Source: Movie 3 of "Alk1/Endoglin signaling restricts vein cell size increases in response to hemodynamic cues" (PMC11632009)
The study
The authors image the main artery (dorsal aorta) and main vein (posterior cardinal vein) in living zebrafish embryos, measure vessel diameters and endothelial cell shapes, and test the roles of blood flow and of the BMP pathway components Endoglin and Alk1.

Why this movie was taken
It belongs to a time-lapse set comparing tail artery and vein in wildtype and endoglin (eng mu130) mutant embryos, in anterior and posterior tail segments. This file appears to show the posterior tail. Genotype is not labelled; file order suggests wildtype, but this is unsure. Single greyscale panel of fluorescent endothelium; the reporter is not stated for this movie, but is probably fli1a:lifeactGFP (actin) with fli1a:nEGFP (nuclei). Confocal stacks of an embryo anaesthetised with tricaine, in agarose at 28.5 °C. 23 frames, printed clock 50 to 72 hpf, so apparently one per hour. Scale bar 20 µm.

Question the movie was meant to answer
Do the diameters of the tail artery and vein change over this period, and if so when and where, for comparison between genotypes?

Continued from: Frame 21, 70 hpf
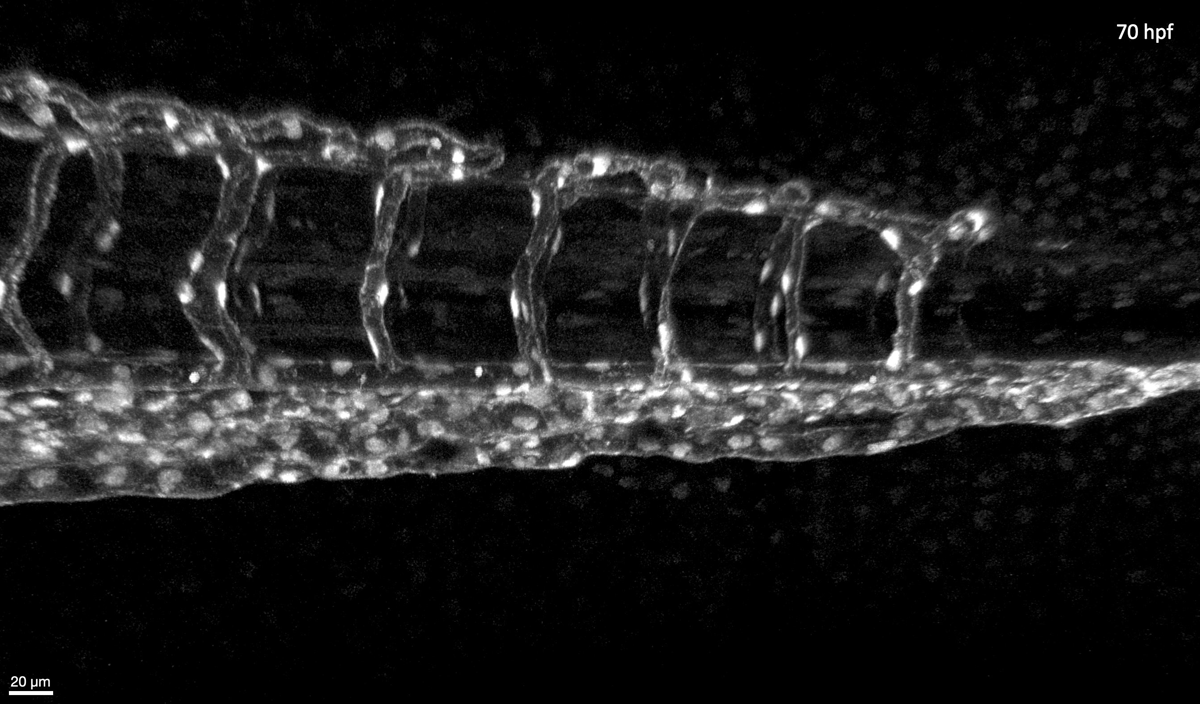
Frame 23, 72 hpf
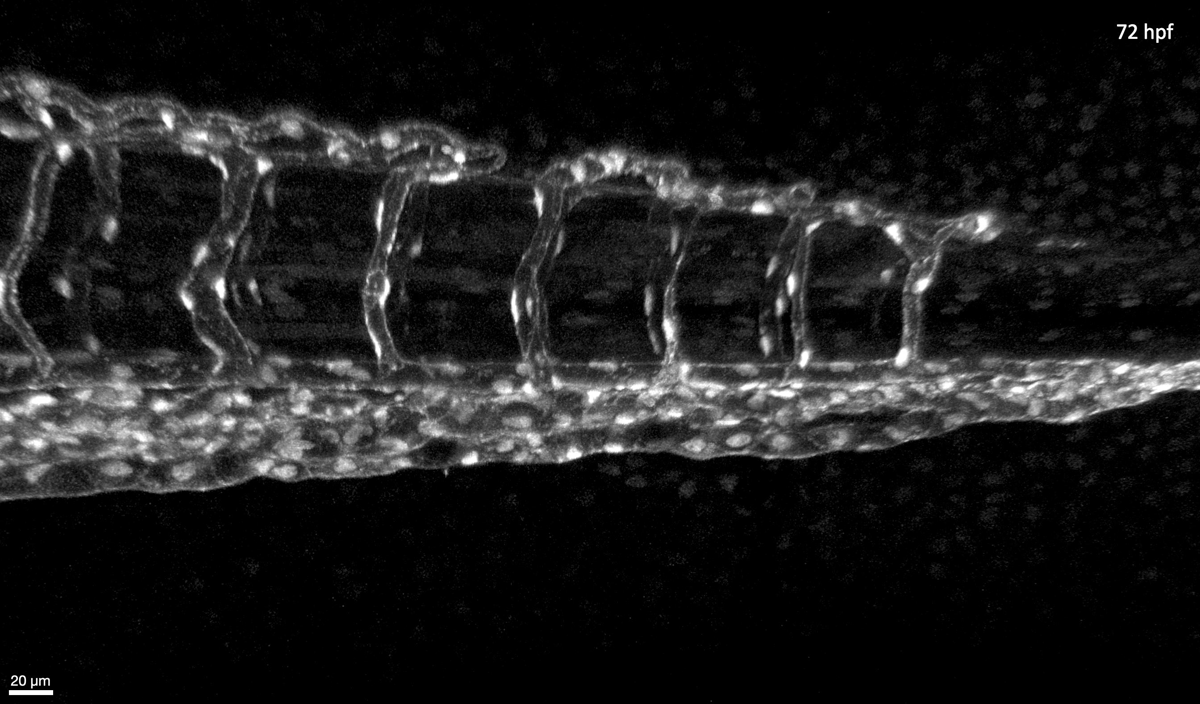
The vein is still narrowing slowly: the depth from arterial roof to venous floor falls about 1–2 µm over these two hours, in most segments, and the step in the floor keeps smoothing. Endothelial cells there are probably still levelling the old plexus outline. The artery is about 11–14 µm wide at the anterior edge and 8–10 µm farther back. Over the whole recording, both vessels narrow along the whole segment. The total depth falls nearly steadily, from about 72 to 47 µm, somewhat faster around 58–64 hpf, and the artery loses a third or more outside the anterior edge. In earlier work the wildtype aorta narrows at this age and the Endoglin-deficient one widens (PMC11392406), so the trend fits wildtype, though the file is unlabelled and without a flow readout the cause stays open.

The paired nuclei on the broad anterior intersegmental vessel move from about 15 to 20 µm apart, and the lower one flattens along the wall, as daughters settling after mitosis would. The two-lobed nucleus in the deeper vessel reads as one body again, so a division there is unlikely.

The hinder mid-tail vessel keeps its forked base on the vein's roof and its slender shaft, so neither full venous conversion nor pruning is complete. The strand left by the hindmost vessel breaks up and is no longer visible, as a withdrawn remnant would be, though focus could hide it.

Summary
The tail circulation is a loop: the caudal artery carries blood out, a venous plexus returns it, and intersegmental vessels feed the dorsal longitudinal vessels. Vessel calibre depends on the number, size and shape of the endothelial cells around each lumen. At 50 hpf the artery was a simple tube above a bulky, scalloped plexus. From 50 to 55 hpf dorsal sprouts extended, withdrew and joined into arches. From 55 to 58 hpf the mesh at the tail-end turn opened into clearer spaces. A mid-tail intersegmental base broke up its arterial cap by 59 hpf, had a foot at the vein's roof by 61 and a fork by 66, while a nucleus moved down it and its upper shaft thinned. The hindmost vessel lost its cell body between 62 and 63 hpf and was probably pruned, leaving a thin strand until about 71. A nucleus in an anterior intersegmental vessel probably divided at 68–70 hpf.

Throughout, artery and plexus narrowed gradually while the tail lengthened. The total depth from arterial roof to venous floor fell from about 72 µm at 50 hpf to 60 at 61 and 47 at 72, about 1.1 µm per hour and somewhat faster around 58–64.

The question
Partly answered. Both vessels narrow. The artery measures about 15–18 µm at 50 hpf, about 15–16 anteriorly and 11–13 tailward at 61, and 8–10 by 72, except near the anterior edge, where it stays about 11–14. It therefore narrows earlier and further toward the tail end. The venous plexus shrinks from roughly 71 to 51 µm anteriorly and from 48 to 32 µm farther back, in every segment and from the first hours. Absolute loss is largest anteriorly; proportional loss is similar or greater posteriorly. Compare 50, 61, 67 and 72 hpf. These are projected widths, including internal bridges and possibly blood progenitors, not lumen diameters.

Among the sister recordings, one anterior segment (Movie 1) narrows in the same way. In the other two (Movies 2 and 4) the artery widens, to about 18–23 µm or more in most places, and the total depth hardly falls after about 55 hpf. Earlier work reports narrowing of the wildtype aorta and widening without Endoglin between 48 and 72 hpf (PMC11392406). This movie therefore fits wildtype, but the files are unlabelled and each shows one embryo, so the genotype comparison isn't settled.

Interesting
1. Spacing between the first and penultimate intersegmental vessels grows about 11%, steadily, yet artery and plexus narrow by a quarter or more. Intersegmental height barely changes, arguing against simple tail rotation. Stretch alone probably cannot explain the narrowing; endothelial elongation or rearrangement may contribute. In wildtype, ventral plexus channels rearrange into a single caudal vein by about 60 hpf (PMC8318303). Moderately sure. Test with three-dimensional lumen and cell-shape measurements, with and without flow.

2. The mid-tail vessel gains a forked base at the vein's roof while a nucleus moves about 25 µm ventrally and its shaft thins. Walls crossing toward the vein exist at several bases from 50 hpf, like the three-way links that resolve into arterial or venous vessels in the trunk (PMC6737902). Ventral migration is typical of arterial vessels there, so this may be a low-flow branch losing cells rather than a venous conversion. Fairly sure of the thinning and migration, less of the link, because the other side's vessel overlaps the base. Test with labelled blood cells, arterial and venous reporters, and optical sections.

3. A dorsal loop ends blindly beside a gap between two intersegmental vessels. A dim, hazy band crosses this gap from 50 hpf, but only a faint strand remains from 61 to 72. An earlier connection may have thinned or been lost under low flow, or it lies deeper. Fairly sure of the gap, unsure of the cause. Test with angiography and longer imaging.

